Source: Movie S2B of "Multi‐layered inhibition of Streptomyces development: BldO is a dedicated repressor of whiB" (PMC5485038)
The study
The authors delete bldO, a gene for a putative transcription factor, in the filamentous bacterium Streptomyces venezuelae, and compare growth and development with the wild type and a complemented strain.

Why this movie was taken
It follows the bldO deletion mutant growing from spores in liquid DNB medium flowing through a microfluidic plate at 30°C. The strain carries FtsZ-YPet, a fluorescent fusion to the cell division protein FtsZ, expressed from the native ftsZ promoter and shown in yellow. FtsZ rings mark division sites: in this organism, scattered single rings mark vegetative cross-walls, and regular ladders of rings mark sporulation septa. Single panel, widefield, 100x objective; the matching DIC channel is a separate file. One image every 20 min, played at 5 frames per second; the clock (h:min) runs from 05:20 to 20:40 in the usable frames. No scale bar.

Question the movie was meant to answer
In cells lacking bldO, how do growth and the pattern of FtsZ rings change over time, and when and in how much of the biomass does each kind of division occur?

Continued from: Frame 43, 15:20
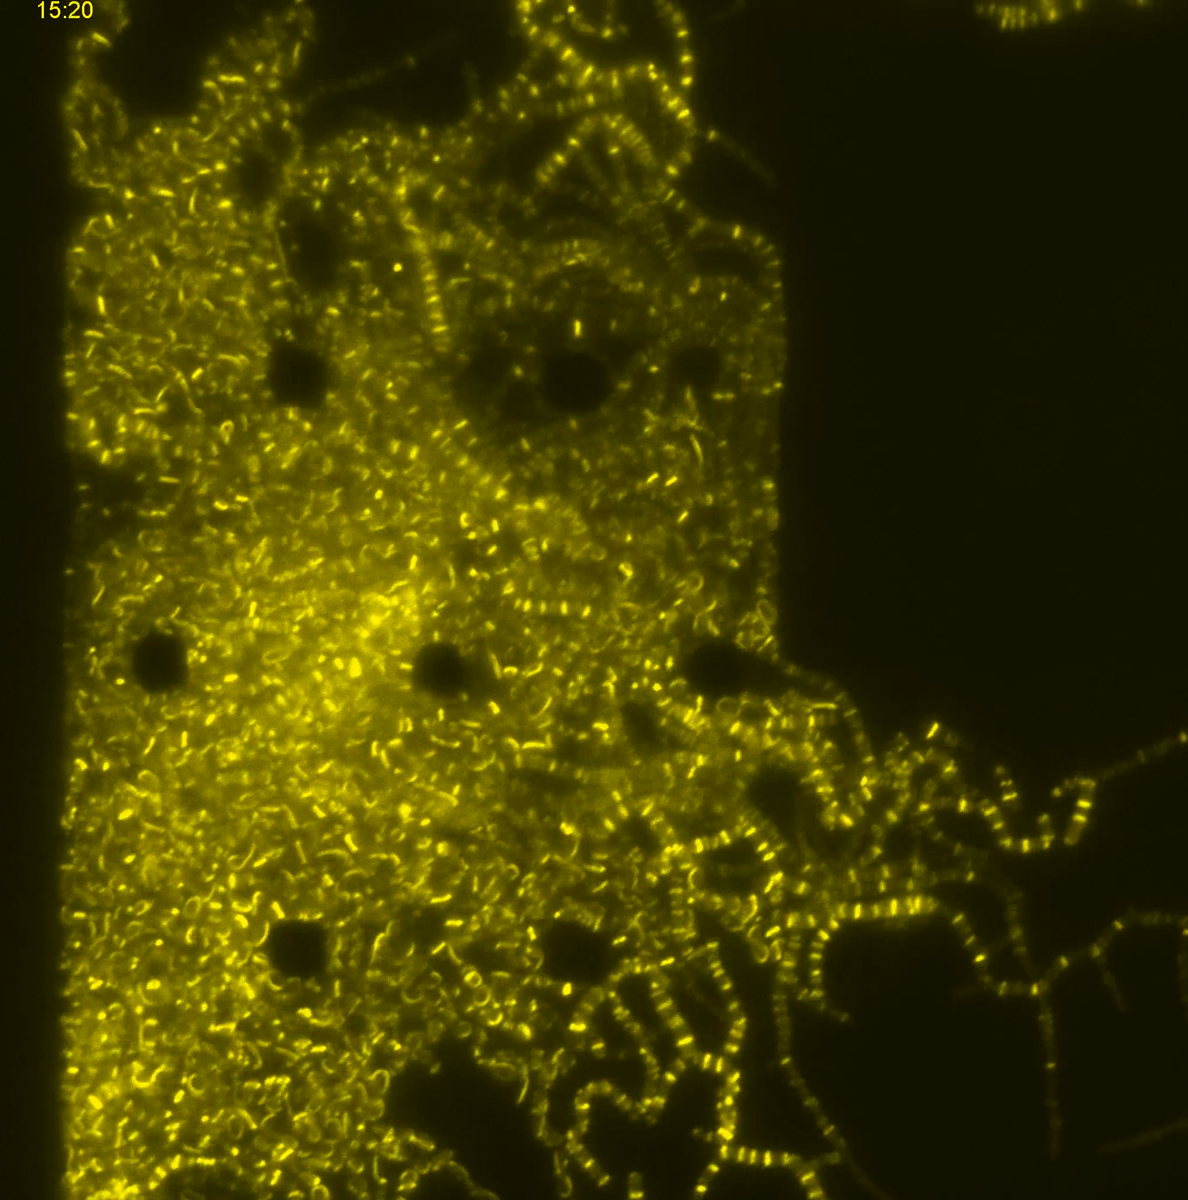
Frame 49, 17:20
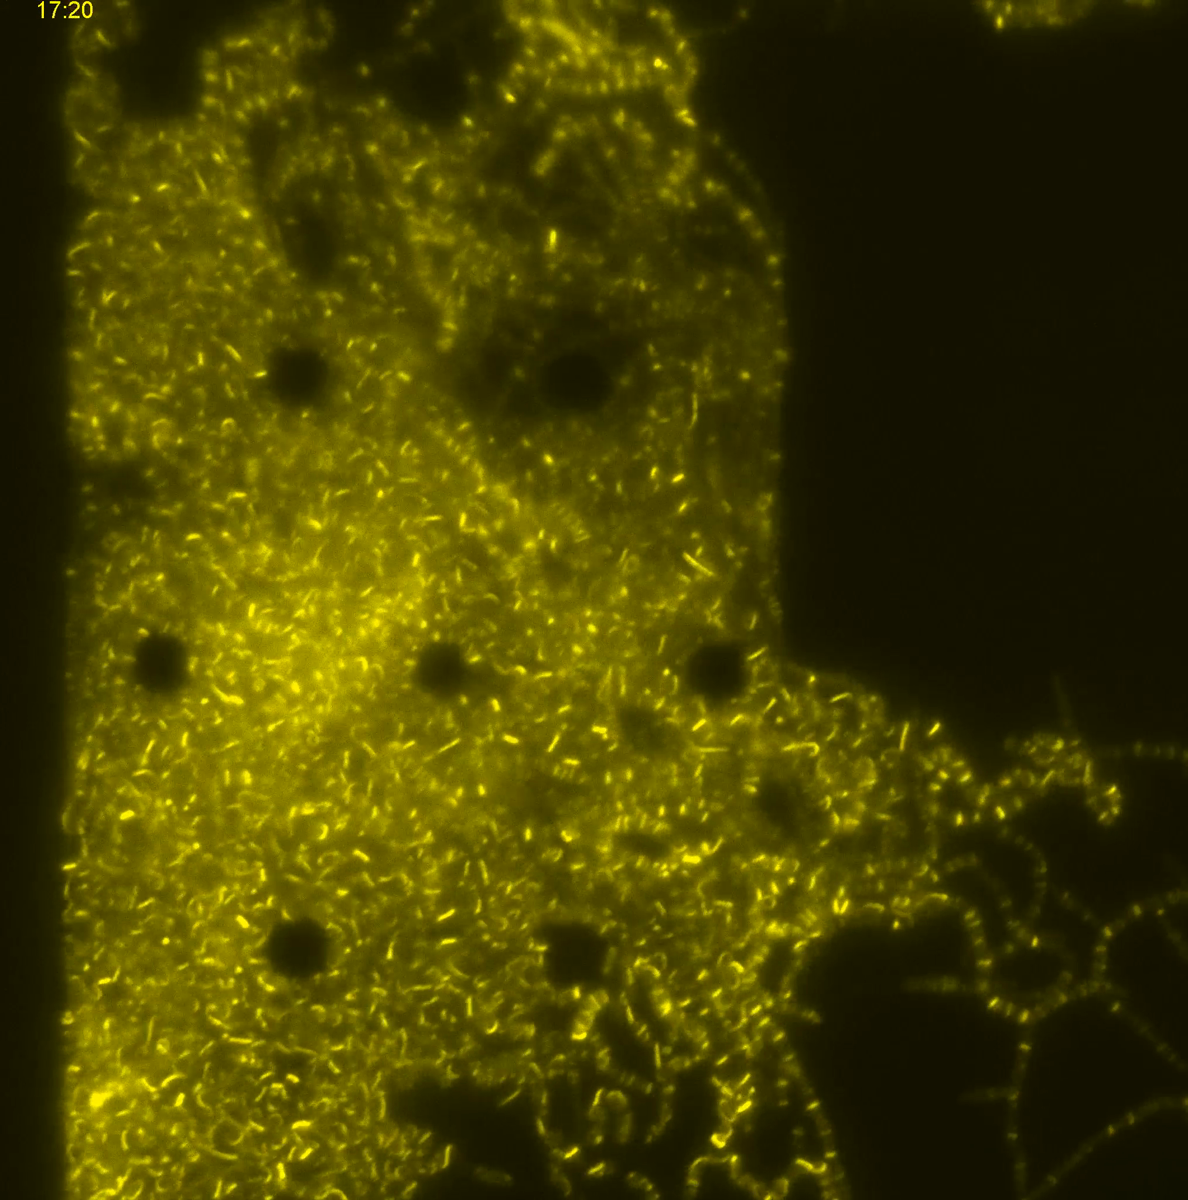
The mutant's second cohort is now fragmenting, so the dense, disordered biomass spreads outward at the expense of laddered hyphae. The lower branches keep recognisable ladders until about 16:00, then break up into misaligned bars and arcs by 17:00 to 17:20. The thick ladder bordering the open space also loses its regular spacing after 16:20, and the zigzag outer hypha packs into a cluster of short units. Softer focus between 16:20 and 17:00 hides the exact order of FtsZ changes, but the matching DIC images already show rounded or plump compartments in both places at 16:40. Loss of alignment soon after ring assembly therefore fits compartments separating after septation, but cannot show whether they are viable spores.

Vegetative growth persists at the margin. The pendant branch grows past the field edge with rings along its shaft, and a thin upper-margin hypha extends while acquiring rings. A new twig rises beside the folded cluster; DIC traces it to the surviving end of the intact hypha just beyond the break, so a compartment there has started a new branch next to dividing neighbours. Within the dense biomass, FtsZ bars still have not cleared. Some now look long and straight, perhaps assemblies across or along swollen compartments, which would favour stalled or aberrant division over continued staggering alone.

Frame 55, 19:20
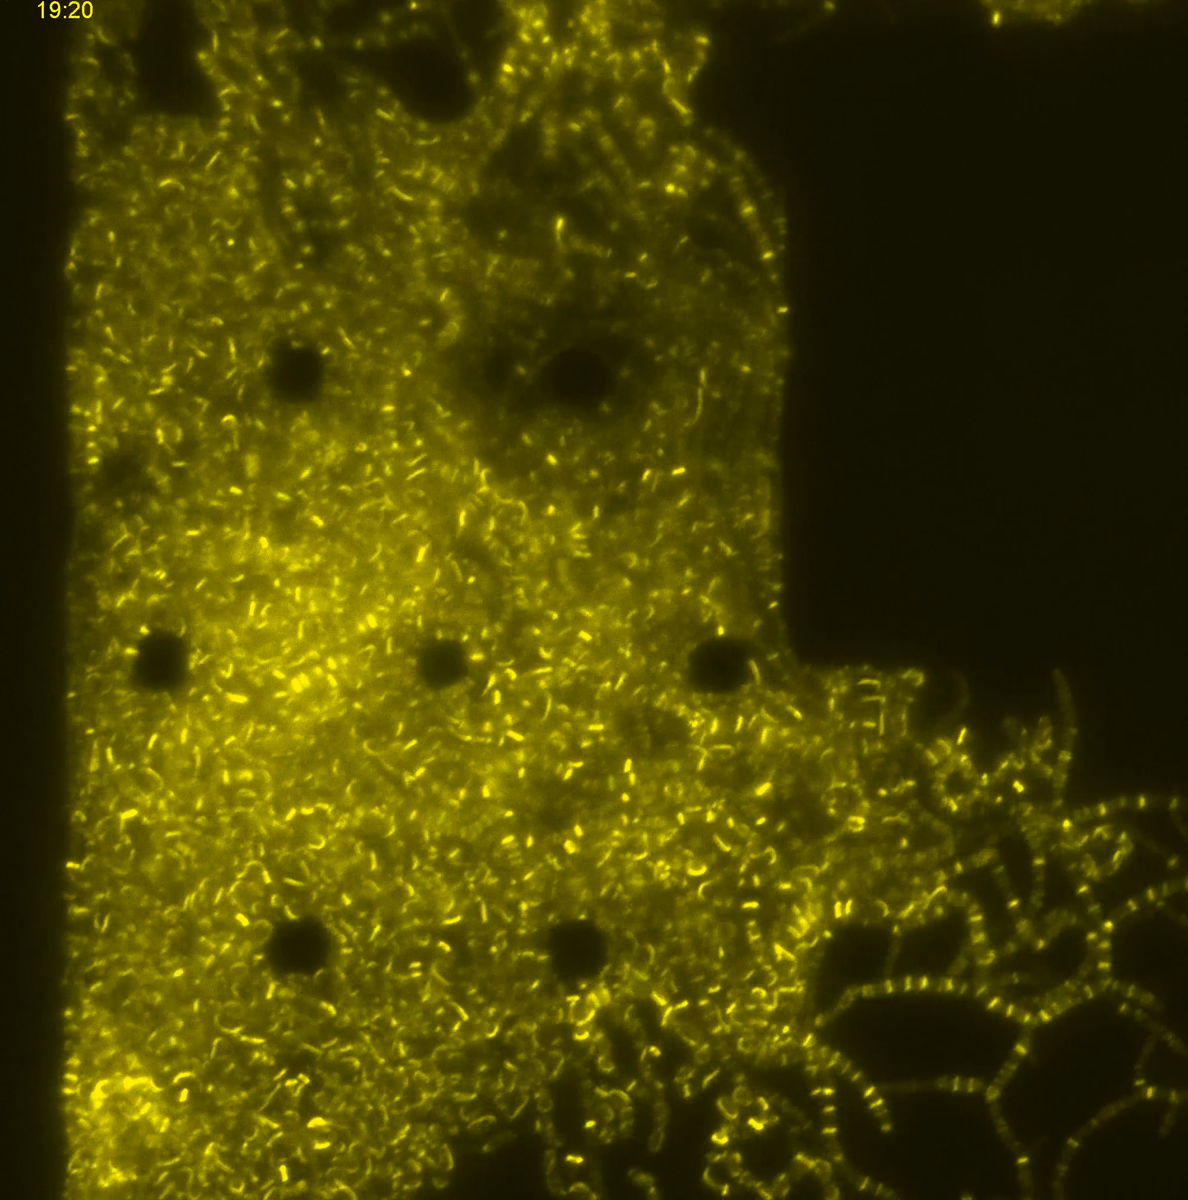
The mutant's youngest hyphae are now dividing as they grow, so ladder formation does not wait for tip extension to stop. The branch crossing the open space is the clearest case: at 17:20 it was short and mostly held diffuse FtsZ, but it elongated to the edge of the dense biomass and by 19:20 carries a bright ladder along nearly its whole length, dimmest near the tip. The branch below it follows suit. Other work identifies BldO as a repressor of *whiB* [PMC6428758], so without it new wall and septum programming probably begin almost together.

Young twigs keep growing: the one beside the folded cluster, which branches from the intact hypha beyond the break, lengthens with diffuse FtsZ at its tip and a few rings behind, and another emerges nearby by about 18:00. In the fragmented biomass, FtsZ bars, arcs and rounded outlines persist with no general clearing, and bars become slightly more numerous. That leaves stalled septation and continued late division as possibilities. Beneath the upper arch, by contrast, bundles of hyphae remain long and unbroken, so fragmentation has not reached all of the mycelium.

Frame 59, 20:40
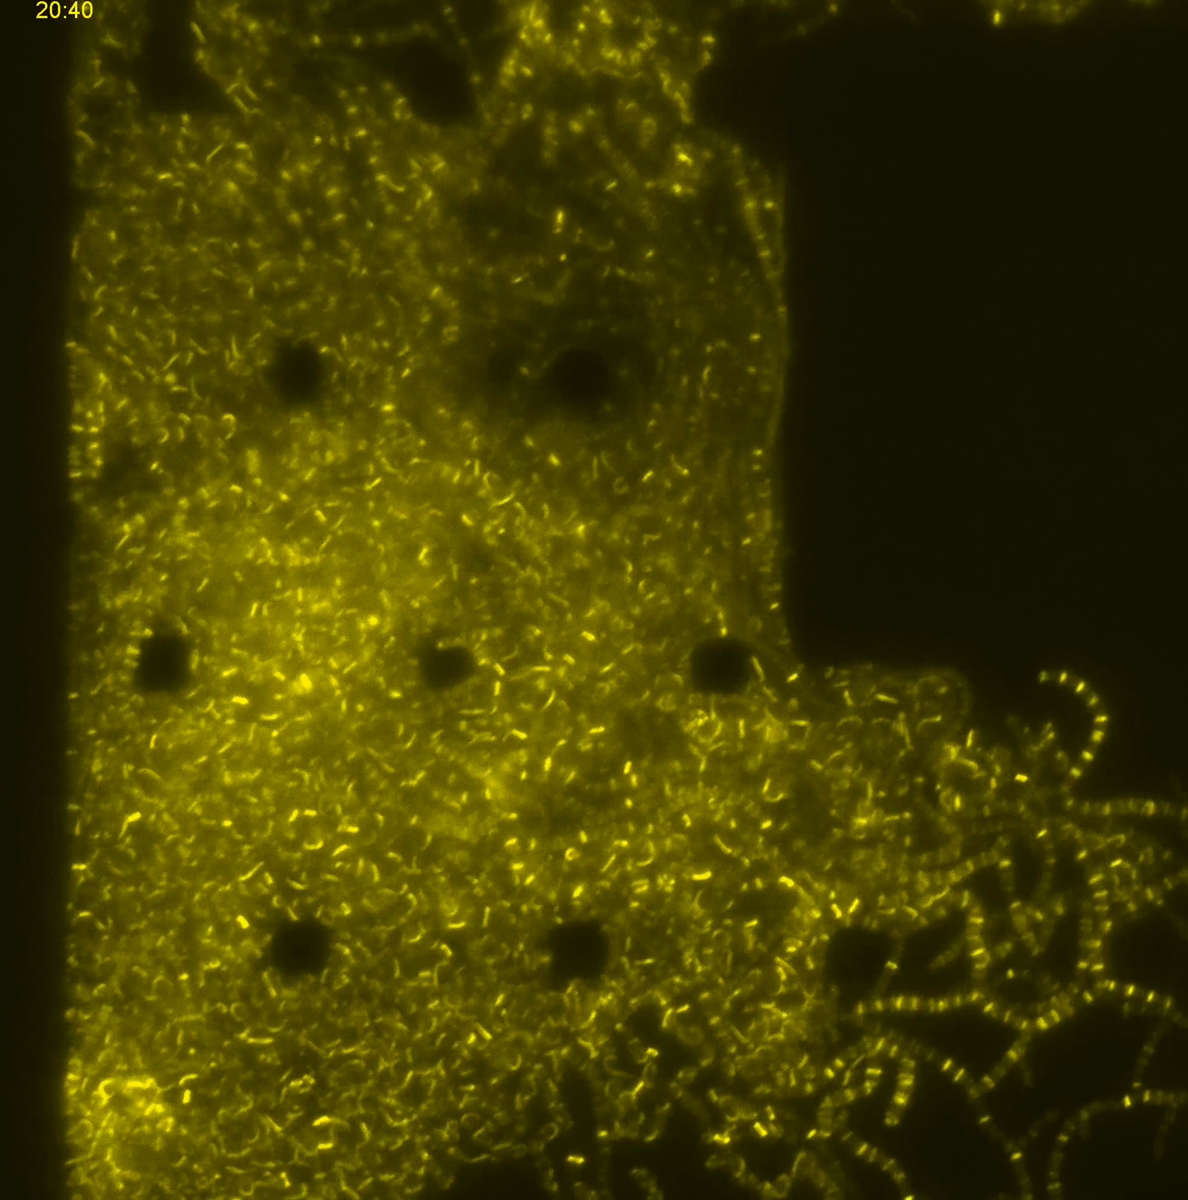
The mutant's youngest hyphae are still entering sporulation-type division as recording ends. In the twig beside the folded cluster, diffuse FtsZ resolves into faint bands by 19:40 and a bright, regular ladder reaching almost to the tip by 20:40. FtsZ probably condenses first into unstable assemblies; in other work SsgB is proposed to recruit FtsZ to these sites and the dynamins keep the rings stable [PMC7968930]. The twig lengthens by roughly a quarter meanwhile and bows outward, because its tip lies against the chamber wall, so extension and septation overlap here too. The branch below the crossing branch also keeps growing, meets the biomass by about 20:00 and gains rings.

FtsZ in the crowded biomass has dimmed by about an eighth since 19:20 at similar sharpness, while the twig's ladder brightens. Late disassembly may have begun, although bleaching or overlap could contribute and many bars persist.

Overall, division switches from single cross-walls to ladders around 07:20–08:20, spreads through most visible biomass, then repeats in younger hyphae. The wild-type movie shows ladders only from 13:00 and in a minority of hyphae, so the mutant's division is earlier by the clock and far more extensive. Its rounded bodies still need a test of viability.

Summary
Streptomyces hyphae grow by tip extension and branching, which do not need FtsZ. FtsZ rings direct either occasional cross-walls or, when sporulation genes are active, ladders of closely spaced septa. In other work BldO represses *whiB* [PMC6428758], whose product acts with WhiA to promote septation [PMC4850268], so its loss probably removes a brake on this switch. The mutant began vegetative, with scattered single rings and a few crowded bands at 05:20. Bands crowded by 07:20, ladders ran through many hyphae by 08:20, and nearly every thick hypha carried one by 09:20. The first laddered hypha kinked by 09:20 and others followed from 09:40. By 13:20 much of the biomass was disordered, with FtsZ in bars, arcs and small outlines; the matching DIC movie shows beaded chains and plump, rounded compartments there. Surviving margins kept growing and branching. They formed ladders behind their tips, and a second cohort broke up between about 15:00 and 17:20. New ladders still formed at 19:20–20:40, while FtsZ in much of the older biomass dimmed slightly but had not cleared.

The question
With its companion movies, the movie answers most of this. Cross-wall-type rings are scattered at 05:20, the first regular ladders appear between 07:20 and 08:20, and ladders fill most visible thick hyphae at 09:20. Growth continues at the margin, and young hyphae carry ladders at 20:40. Sporulation-type division therefore reaches most of the visible biomass and recurs in new growth; DIC shows rounded compartments through most of the field by the end, with long hyphae remaining beneath the upper arch and at the margin. In the wild-type movie ladders start at 13:00 and in the complemented strain at about 11:40. Both reach only a minority of hyphae, and most filaments are still intact at the end. The extent is thus clearly excessive in the mutant. The timing is less clear: mutant germ tubes appear at about 00:40, against 04:00 in both controls, so ladders follow germination by about 7 h, against 7.5 h (complemented) and 9 h (wild type, imaged hourly). Each strain is one field, the exact fraction is hidden by overlap, and viability needs germination tests.

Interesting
1. FtsZ bars and arcs persist for hours after filaments lose alignment (13:20–20:40). In both controls the rings of folded ladders shrink to dots and dim within a few hours; here the bars stay long. Constriction probably stalls, or late divisions replenish the rings. Persistence is clear; the cause is uncertain. Tracking single rings alongside a membrane or new-wall dye would separate these.

2. Ladders and fragmentation recur in successive cohorts, suggesting that each hypha runs its own division clock. The outer hypha and its thin neighbour each went from ladder to folding or breakage in roughly one and a half hours, about half the time seen in the clearest complemented ladder. I am fairly confident of the recurrence, less so of local control, since nutrients or crowding could also set the timing. A *whiB* reporter imaged with FtsZ, with hyphal birth times and altered medium flow, would test it.

3. A twig rises beside the folded outer chain (17:20) and later forms a ladder (20:40). DIC traces it to the surviving end of the intact hypha just beyond the break, so it is a new branch rather than a germinating spore. Confidence in this origin is good. It shows that one compartment can start tip growth while its immediate neighbours separate. A tagged DivIVA, which marks growing tips, would show when that site was chosen.

